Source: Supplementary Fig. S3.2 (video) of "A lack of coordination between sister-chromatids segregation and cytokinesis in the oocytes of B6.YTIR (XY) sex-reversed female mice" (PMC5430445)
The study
B6.Y-TIR mice carry X and Y chromosomes but can develop ovaries. The authors collect oocytes from these XY females and from XX littermates, and compare their second meiotic division after artificial (parthenogenetic) activation without sperm.

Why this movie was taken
It is one of three live confocal recordings of spindle and chromosome behaviour. From the text and file order it shows an oocyte from an XY female; which example in the printed figure it matches is not certain. The oocyte was injected with mRNAs at the germinal vesicle stage, matured in vitro to metaphase II, then activated with 10 mM SrCl2 in calcium-free medium. Green is β5-tubulin-GFP (microtubules, spindle); red is histone H2B (called mCherry in the results, mRFP1 in the methods), marking chromosomes; grey is transmitted light. Single panel. Oocytes were monitored for up to 5 h; no clock or scale bar is visible in the frames supplied, and the frame interval is not stated.

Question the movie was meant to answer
How do the spindle and chromosomes behave after activation, and how does the cell itself behave meanwhile?

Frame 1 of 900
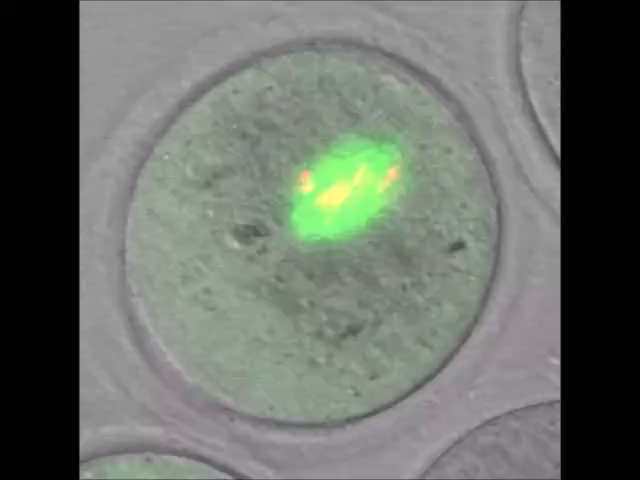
This is a mouse egg inside its zona pellucida, from an XY female. Its meiotic spindle is built without centrioles, from microtubules (tubulin-GFP) that capture the chromosomes (H2B). In normal metaphase II, the spindle lies just under the cortex with chromosomes on one equatorial plate, and Emi2 holds the cell there by inhibiting APC/C. Strontium stands in for sperm: it triggers calcium rises that, in other work, lead to Emi2 destruction. APC/C then removes cyclin B and securin, separase cuts the remaining centromeric cohesin, and sister chromatids part. A cortex polarised by the nearby chromosomes and spindle then pinches off a small second polar body. The experiment asks whether XY eggs can carry out this sequence.

The egg still appears to be in an M-phase state, with condensed chromosomes, a dense, bulky spindle and a round, smooth cell outline. The organisation already looks abnormal. A central band of chromosomes is accompanied by two separate groups at the spindle margins, suggesting failed alignment, although early separation cannot be excluded from one frame. The spindle also sits well inside the cytoplasm in this view, which could weaken its cue to the cortex, unless it lies near the surface above or below this plane. No polar body is visible here.

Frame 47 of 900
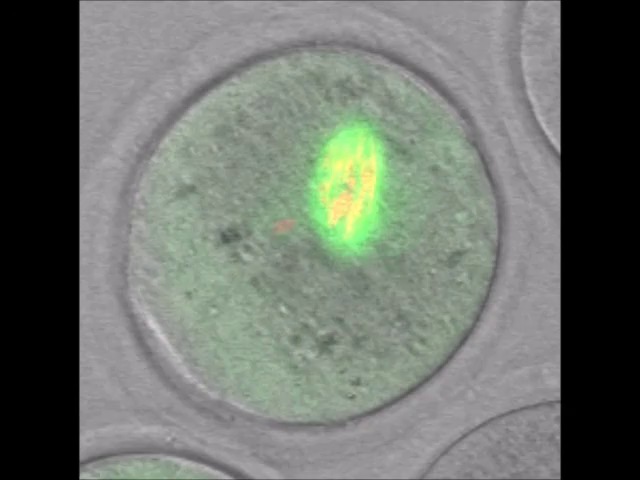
The egg has probably left metaphase arrest and begun anaphase, but without an orderly split. For most of this interval the chromosomes stay clumped mid-spindle, with a few at its flanks, which favours failed alignment over early separation in the first view. Late in the interval the H2B-marked chromatin becomes drawn into several strands along the spindle axis, while the spindle narrows and separate microtubule bundles become visible. This would fit chromatids released by separase and pulled poleward at different times, some perhaps lagging or still linked. A tilt of the spindle in depth could contribute to the change in appearance.

At least one chromosome lies outside the main microtubule mass, so it probably lacks stable attachments and may be left behind.

The spindle also turns gradually within the cytoplasm, perhaps through actin-driven forces or cytoplasmic flow, yet remains away from the visible cortex. The cell outline stays smooth, with no furrow or polar body bulge.

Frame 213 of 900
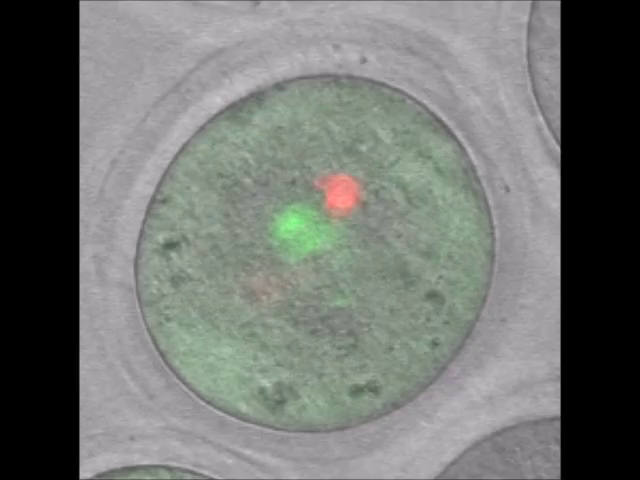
The egg has carried out anaphase and attempted a division that failed. Over successive passes through its depth, H2B chromatin splits along the spindle axis, masses at both poles by about frame 87 and keeps moving apart, so APC/C and separase have probably acted.

From about frame 61 the cortex near the spindle forms shoulders. By frames 87-103 a furrow pinches both sides, marking off a lobe with a neck about 60% of the egg's width and no chromatin in these planes; a tubulin-GFP bundle appears at one side of the neck. By the next pass it has relaxed to a shoulder, and the egg then rounds up. In normal mouse eggs the midzone induces a furrow only in nearby cortex (PMC3179692), and its contraction competes with attraction of chromatids to the cortex (PMC8448345). Here the spindle moves inward, roughly a tenth of an egg diameter as the furrow deepens, leaving both sets on the egg side. The furrow probably lost midzone support and collapsed.

Segregation is untidy. Trailing strands persist in the midzone. The small chromosome first seen outside the spindle joins the lower mass, while a different strand on the opposite flank comes free, probably as the hook seen beside the spindle from about frame 131, with no visible microtubules.

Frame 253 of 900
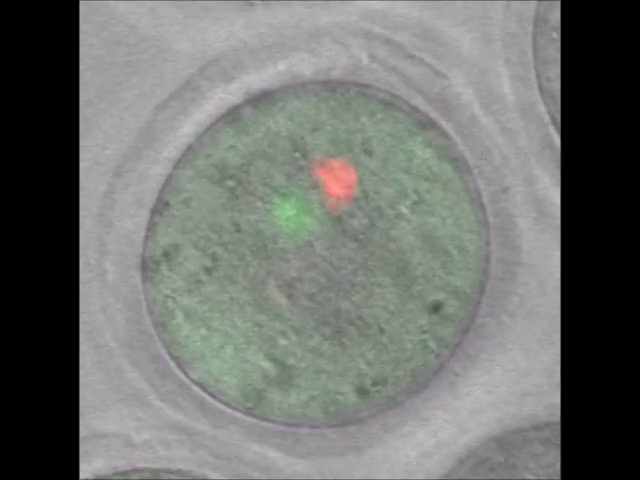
The egg is in late anaphase or telophase, undivided after its furrow collapsed. Many differences between these views come from focus passing through the depth, but compared with the previous pass the midzone has really shrunk: its area of dense tubulin-GFP falls by more than half. The two chromatin masses lie at different depths on either side of what remains, in which antiparallel overlaps are probably bundled by PRC1 and kinesins, as in other cells. They continue to separate, to about a third of the egg's diameter, so elongation or some other outward pull persists while the spindle is lost.

A chromatin strand runs from the lower mass along one thick microtubule bundle, tapering into the midzone. Its taper suggests stretching, perhaps because sister arms remain entangled or one kinetochore binds both poles. No connection to the upper mass is visible, so a trailing chromatid arm is also possible. The upper mass has mostly drawn in the thick arm it carried earlier, keeping small bumps. The separate hook-shaped chromosome still has no visible microtubules and was probably excluded from segregation.

The cortex is round and smooth, with no new furrow, so the egg does not attempt division again here.

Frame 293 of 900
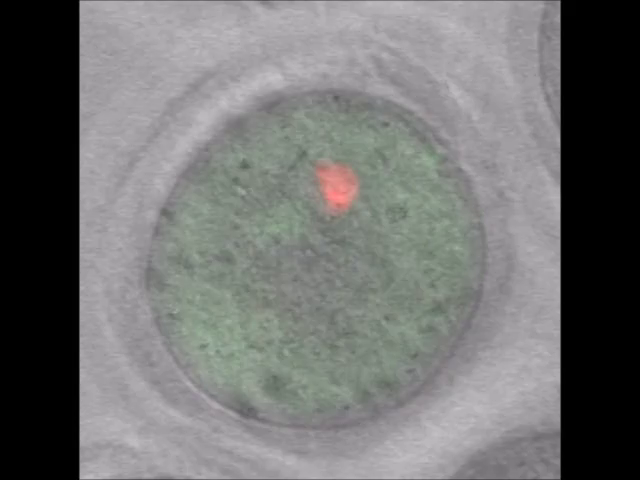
The egg is in telophase, with its chromatin divided, its cytoplasm whole and its midzone now collapsing. The current view lies at an edge of the depth series, where the cell outline is smaller and blurred, but across the whole pass tubulin-GFP no longer forms a continuous plate. It is reduced to a patch beside the upper mass and a few short bundles on the other side of the old midzone, probably stabilised antiparallel overlaps outlasting the kinetochore fibres. The two masses nevertheless keep moving apart, so forces beyond the spindle, perhaps cytoplasmic flow or attraction to the cortex, may now be carrying them.

The lower chromatin mass is compact and rounded, but one arm still points toward the midzone. It ends short of the midzone microtubules with no visible continuation to the upper mass, which favours a trailing chromatid over the stretched bridge suggested earlier, though a thread too thin or dim to detect remains possible.

The hook-shaped chromosome remains outside both masses, so it could later form its own small nucleus. Neither mass has visibly decondensed into a pronucleus, and the cortex shows no new furrow or polar body in the planes seen.

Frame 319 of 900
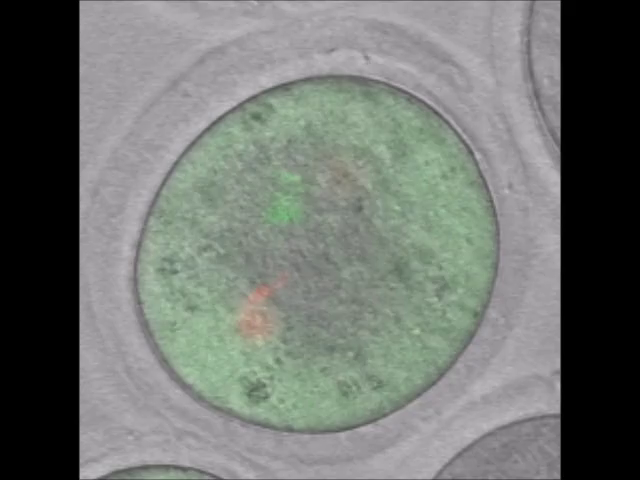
The egg appears to be moving through late telophase, dismantling its spindle without dividing. As the recording passes through its depth again, tubulin-GFP marks only small, separate patches between the chromatin masses. None of these planes shows the dense midzone plate seen in earlier passes, so this is probably real disassembly. As Cdk1 activity falls, most spindle microtubules would depolymerise, leaving short, bundled overlaps as the last remnants.

The lower chromatin mass is now a smooth, nearly spherical body, as expected if its chromosomes are coalescing and a nuclear envelope is starting to form, though no envelope is resolved. Its arm still reaches inward but no longer has a microtubule bundle beside it. It ends freely, which further supports a trailing chromatid and suggests that little force is left to pull it in.

The small hook-shaped chromosome is still isolated and free of visible microtubules. The cortex shows no furrow, so both chromatin sets remain in one cytoplasm.

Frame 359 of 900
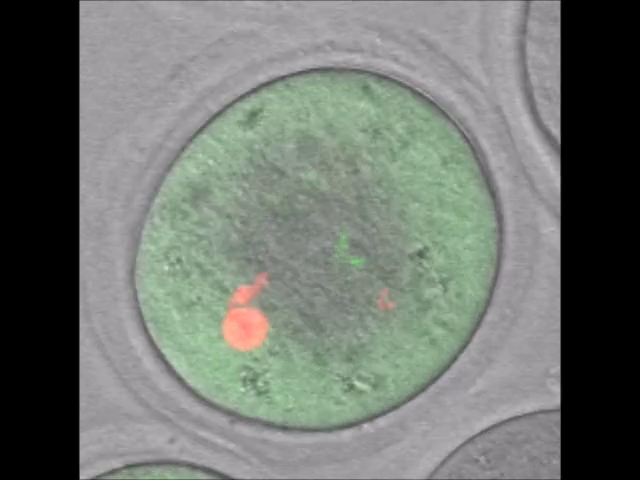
The egg seems to be passing from telophase into interphase, with both chromatin sets rounding into separate nuclei in one undivided cytoplasm. As focus moves through the cell, H2B marks a smooth, evenly filled sphere on each side, so the upper mass has reached the same stage as the lower. Chromosomes have probably coalesced and nuclear envelopes are assembling as phosphatases reverse Cdk1 phosphorylation, though no envelope is resolved and full pronuclear swelling is not yet evident.

The spheres are still moving apart, to nearly half the egg's diameter, although tubulin-GFP is reduced to small, separated bundles. A spindle is therefore unlikely to be pushing them; cytoplasmic flow or the attraction of chromatin to the cortex known from normal eggs (PMC8448345) could carry them outward.

Each sphere carries a blunt arm pointing inward. Neither visibly reaches the other, so these could be two trailing chromatids or the ends of a resolved bridge; the arms may be enclosed as nuclear lobes or become micronuclei. The hook-shaped chromosome remains stranded, with no visible microtubule link. The smooth cortex shows no new furrow, so nuclear exit from meiosis is proceeding after cytokinesis failed.

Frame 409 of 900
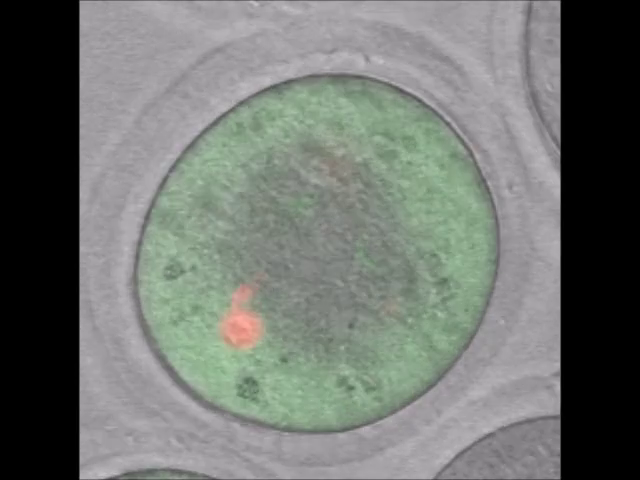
The egg is settling further into interphase, with two nuclei forming in one undivided cytoplasm, but slowly. The focus again passes through its depth, so matching planes are the fair comparison: there the lower sphere keeps its size, so the import-driven swelling of a growing pronucleus is not yet evident. Its H2B signal now looks slightly mottled, with a brighter rim, perhaps the first loosening of chromatin.

In one plane, the upper mass's inward arm ends in a rounded bead against the main sphere. Trailing chromatin there is probably being wrapped as a nuclear lobe or micronucleus. The lower arm remains elongated and its link to the sphere looks thin, so it may round up separately. The hook-shaped chromosome is still isolated and has not visibly rounded.

Tubulin-GFP persists in two small patches between the masses, so the most stable midzone overlaps have outlasted the rest of the spindle. No furrow appears at the cortex in these planes.

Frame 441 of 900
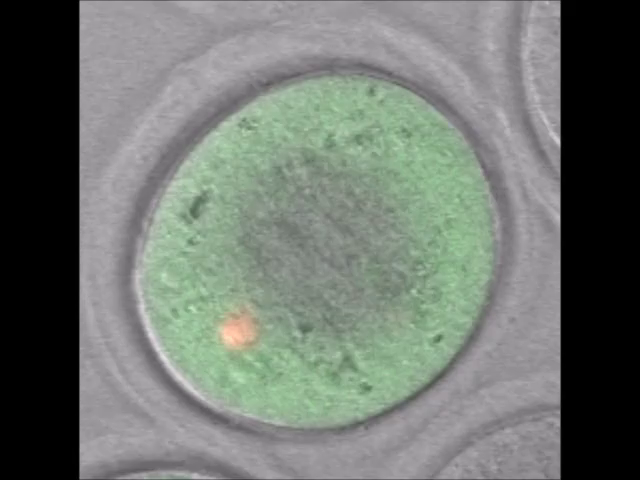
The egg remains in early interphase, with two compact nuclei probably assembling in one undivided cytoplasm. Another pass through its depth accounts for most differences, including the stronger cytoplasmic tubulin-GFP in the current view, so little has really changed.

The upper chromatin sphere again carries a rounded bead on its inward side, joined by a narrow neck, which supports trailing chromatin being enclosed as a nuclear lobe or micronucleus. A small point on its flank may be another chromosome end not yet drawn in. The lower sphere shows a rim around a darker interior in one plane, perhaps chromatin loosening around a nucleolus precursor, although defocus could produce the same look. Neither sphere has clearly swollen.

Tubulin-GFP still marks one compact patch near the upper mass, so a stable midzone remnant persists, but without a matching furrow to use it. The hook-shaped chromosome is only faintly detected in these planes, leaving its fate open.

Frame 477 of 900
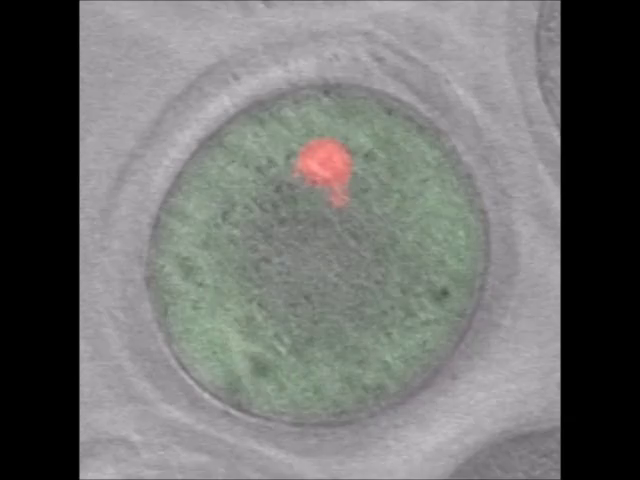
The egg is still in early interphase, with two chromatin sets forming separate nuclei in one undivided cytoplasm. Focus crosses its depth again, and little has changed beyond what that explains.

When sharply focused, the lower sphere is evenly filled, and a darker interior appears only as it blurs, so the rim noted last time was probably defocus rather than loosening chromatin. Its arm is still joined to the sphere by a narrow waist and tapers inward, so this trailing chromatin has neither been drawn in nor pinched off. The upper sphere keeps its bead and flank point, and its H2B signal is mottled, perhaps the first sign of decondensation. Neither sphere has clearly swollen.

The stranded chromosome is detected again, now as a small, compact spot rather than a hook. It may be rounding toward a micronucleus, though viewing angle could contribute. Tubulin-GFP still marks two separate patches at different depths, so more than one midzone remnant persists. No furrow appears in these planes.

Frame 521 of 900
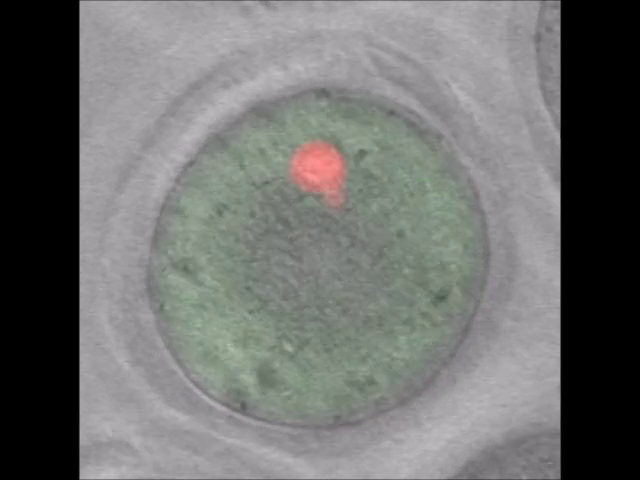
The egg is still in early interphase, with two nuclei probably assembling in one undivided cytoplasm, and the main change is that the upper chromatin set is tidying its outline. At closely matching depths, its sphere has become smoother, the small flank point is no longer visible, and the inward arm looks shorter and broader at its base, with a less distinct bead. Trailing chromosome ends are probably being gathered into the main nucleus as its envelope forms, though a slightly different focal plane could contribute. The sphere has not clearly swollen.

The lower sphere keeps its arm, a thick lobe behind a narrow waist with a thin tip, so that chromatin is still neither absorbed nor released. The stranded chromosome again shows a short tail beside its bright spot, so the rounding suggested last time was probably a viewing effect. Both tubulin-GFP midzone remnants persist, and the cortex shows no furrow in these planes.

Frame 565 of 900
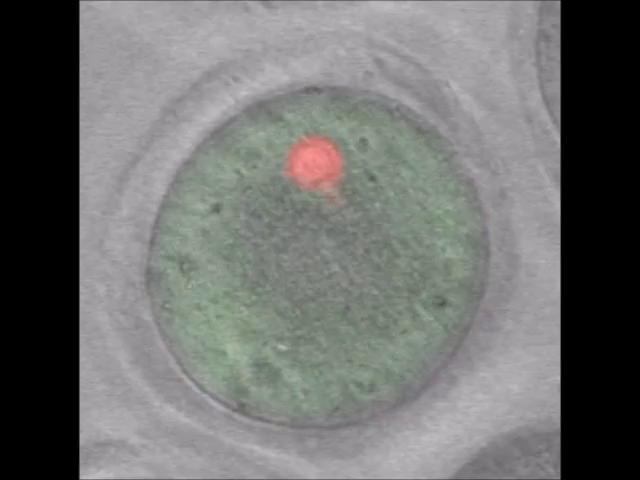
The egg is still in early interphase, with two nuclei assembling in one undivided cytoplasm, and the upper one is beginning to swell. At its best-focused depth its H2B sphere is now nearly a fifth wider than when it first rounded up, after small increases on each successive pass. Its chromatin is mottled. Decondensation and import through a closing nuclear envelope would produce both, though no envelope is resolved. The lower sphere has changed much less, so the two nuclei may be progressing at different rates in the same cytoplasm.

The upper inward arm looks thin and faint in the current view, but across the whole depth it keeps about the same length, so trailing chromatin has probably not been drawn in. The lower lobe and its tapering tip also keep their shape. The stranded chromosome remains isolated with its short tail, and tubulin-GFP still marks both midzone remnants. The cortex shows no furrow in these planes, so neither chromatin set has been expelled.

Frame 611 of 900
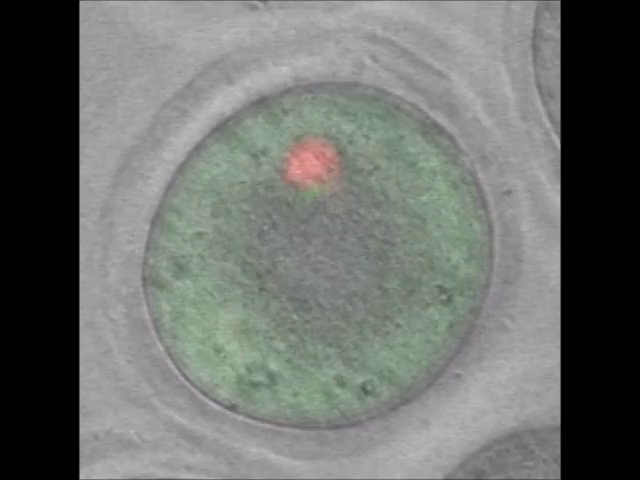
The egg remains in early interphase with two nuclei probably assembling in one undivided cytoplasm, and the upper one continues its slow swelling while little else changes beyond what the shifting focus explains. At matching depths it has widened slightly again and now exceeds the lower nucleus by a little, consistent with nuclear import and decondensation. Early in the interval its inward arm appears as a thick, clear tail, so its trailing chromatin is still outside the main sphere.

The lower sphere is evenly filled in sharp focus and has grown much less. Its lobe is held by a narrow waist and ends in the same tapering tip. With the spindle largely gone, neither arm probably has much force left to pull it in, so each may be enveloped where it lies. The stranded chromosome keeps its short tail, and tubulin-GFP still marks both midzone remnants, one beside the upper nucleus. The smooth cortex shows no furrow in these planes, so both chromatin sets stay inside.

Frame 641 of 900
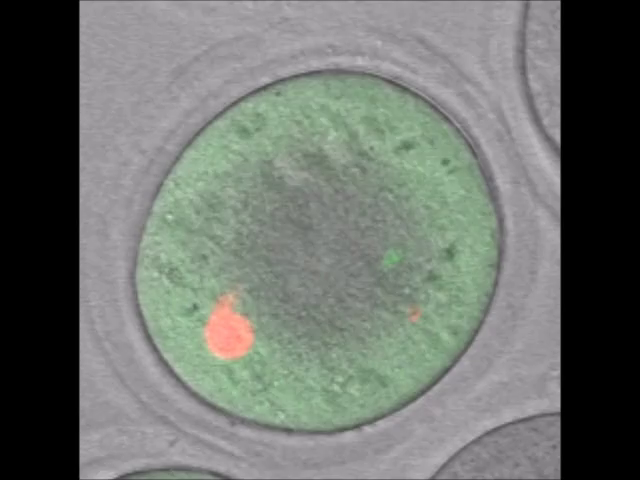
The egg stays in early interphase, with two nuclei in one undivided cytoplasm. Another pass through its depth explains most of the difference, but the upper nucleus is still widening slowly, now by nearly a quarter since it first rounded up, as gradual nuclear import would produce. The upper sphere again shows its inward tail across several planes, and the lower sphere, evenly filled with H2B and growing much less, keeps its lobe and faint tip. The trailing chromatin remains unincorporated.

The stranded chromosome is still a small hook, neither visibly rounded nor joined to either nucleus. The tubulin-GFP patch nearest it is compact and lies to the side of the line joining the nuclei. It can be followed back, pass by pass, to a bundle at one edge of the old midzone that has shrunk and drifted outward, so it is probably a displaced midzone remnant rather than a newly formed microtubule-organising centre. A gap separates it from the chromosome, so no attachment is evident. The cortex shows no furrow.

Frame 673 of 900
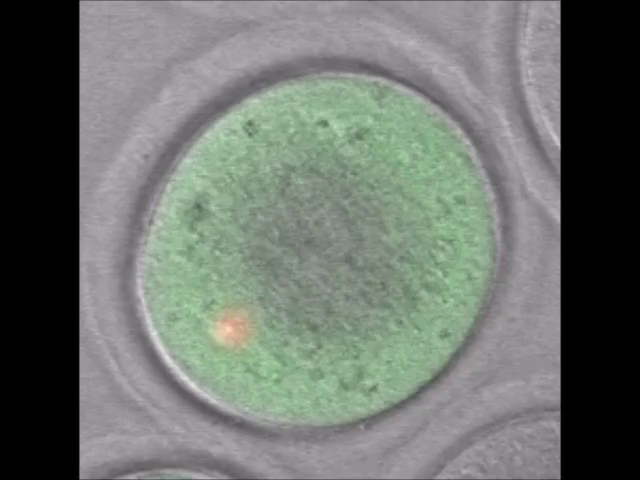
The egg remains in early interphase, with two nuclei probably assembling in one undivided cytoplasm. Focus has swept through its depth and started over, so the upper nucleus and stranded chromosome are merely out of plane in the current view. The slow swelling of the upper nucleus is the only continuing change.

The lower set's lobe of trailing chromatin stays sharp as its sphere blurs, so it extends out of the sphere at a different depth. It remains joined by a waist and no separation is shown, though it could still be enclosed as a nuclear lobe or micronucleus. The upper nucleus still carries its tail, with faint tubulin-GFP on its inward side, so a midzone remnant probably persists there.

The nuclei have stopped moving apart and hold their places, about half an egg diameter from each other, without moving together. The inward migration known from pronuclei in normal zygotes is therefore not yet evident. The cortex shows no furrow.

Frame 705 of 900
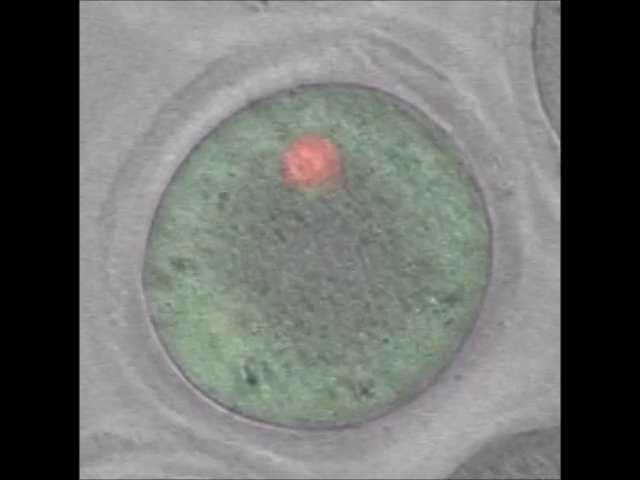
The egg remains in early interphase, with two nuclei probably assembling in one undivided cytoplasm. Focus has moved through its depth again, bringing each chromatin set into view in turn, and no clear new step has occurred beyond the slow growth of the upper nucleus.

The lower set's lobe joins its sphere across a fairly broad base in one plane, so its separation into a micronucleus is not advanced. Farther along, the lobe narrows and ends in a small bead, perhaps a chromosome end not yet gathered in.

The lower sphere is evenly filled with H2B while the upper looks mottled and is now about a tenth wider. Decondensation and import could be further along in the upper nucleus, though it lies at a dimmer depth, which could add to the mottling. The stranded chromosome and both tubulin-GFP patches persist, one still on the upper nucleus's inward side, and the cortex shows no furrow.

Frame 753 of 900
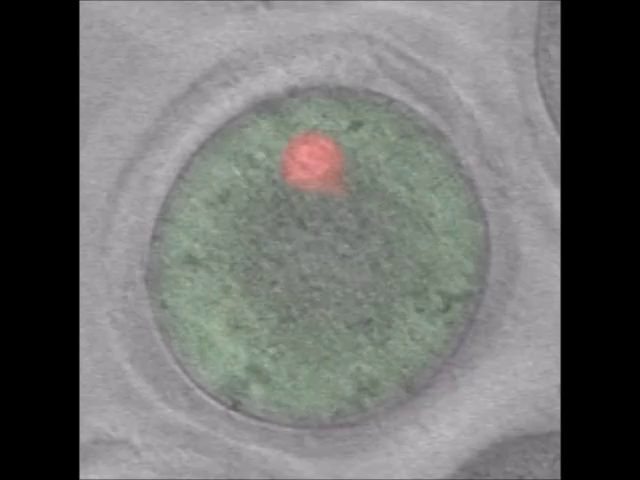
The egg remains in early interphase, with two nuclei probably assembling in one undivided cytoplasm. Focus has passed through its depth and restarted, and the upper nucleus again proves slightly wider, by now about 30% more than when it first rounded up, while the lower has gained less than a tenth.

The upper sphere's H2B is nearly uniform in its best-focused plane and mottled or ring-like elsewhere, so texture alone does not distinguish the two nuclei; size does. Just before its H2B comes into focus, the upper nucleus's position shows a pale, rounded area lacking the usual cytoplasmic granules. It could be the edge of an enclosed nucleus excluding organelles, which would fit import-driven swelling, but no envelope is resolved.

The upper tail is becoming a shorter point on the growing sphere, and the lower lobe with its tapering tip persists. The stranded chromosome is still a separate hook. Tubulin-GFP still faintly marks the patch under the upper nucleus and the isolated spot nearer that chromosome, both shrinking but long-lived. The cortex shows no furrow.

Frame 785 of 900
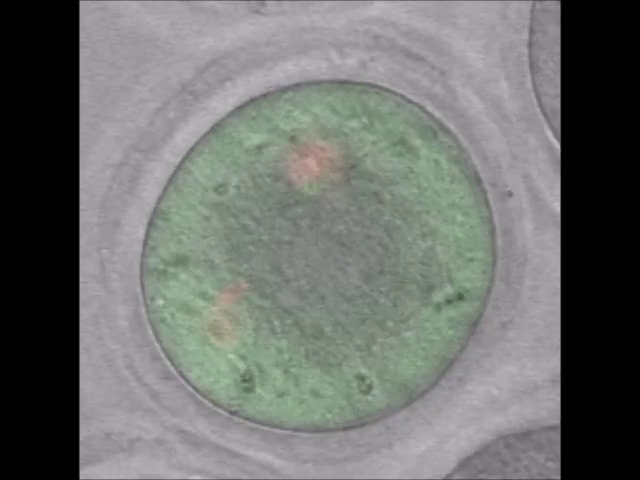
The egg remains in early interphase, with two nuclei probably assembling in one undivided cytoplasm. Focus has restarted and crossed most of its depth, and no clear new step has occurred beyond the upper nucleus's slow swelling.

The trailing chromatin still records how the sets separated. The lower set's lobe sharpens at depths between the two nuclei and points almost directly at the upper one, as expected for a chromatid arm that lagged along the old spindle axis. The upper tail slants away from the lower nucleus. The two arms are therefore probably separate stragglers, making the resolved bridge I raised earlier less likely, though a nucleus could have turned since.

The lower sphere is evenly filled with H2B and has grown only slightly, so import-driven growth is well behind that of the upper nucleus. The stranded chromosome remains a small separate body, with a gap between it and the nearby tubulin-GFP spot. Another tubulin patch stays on the upper nucleus's inward side. The cortex is smooth, with no furrow.

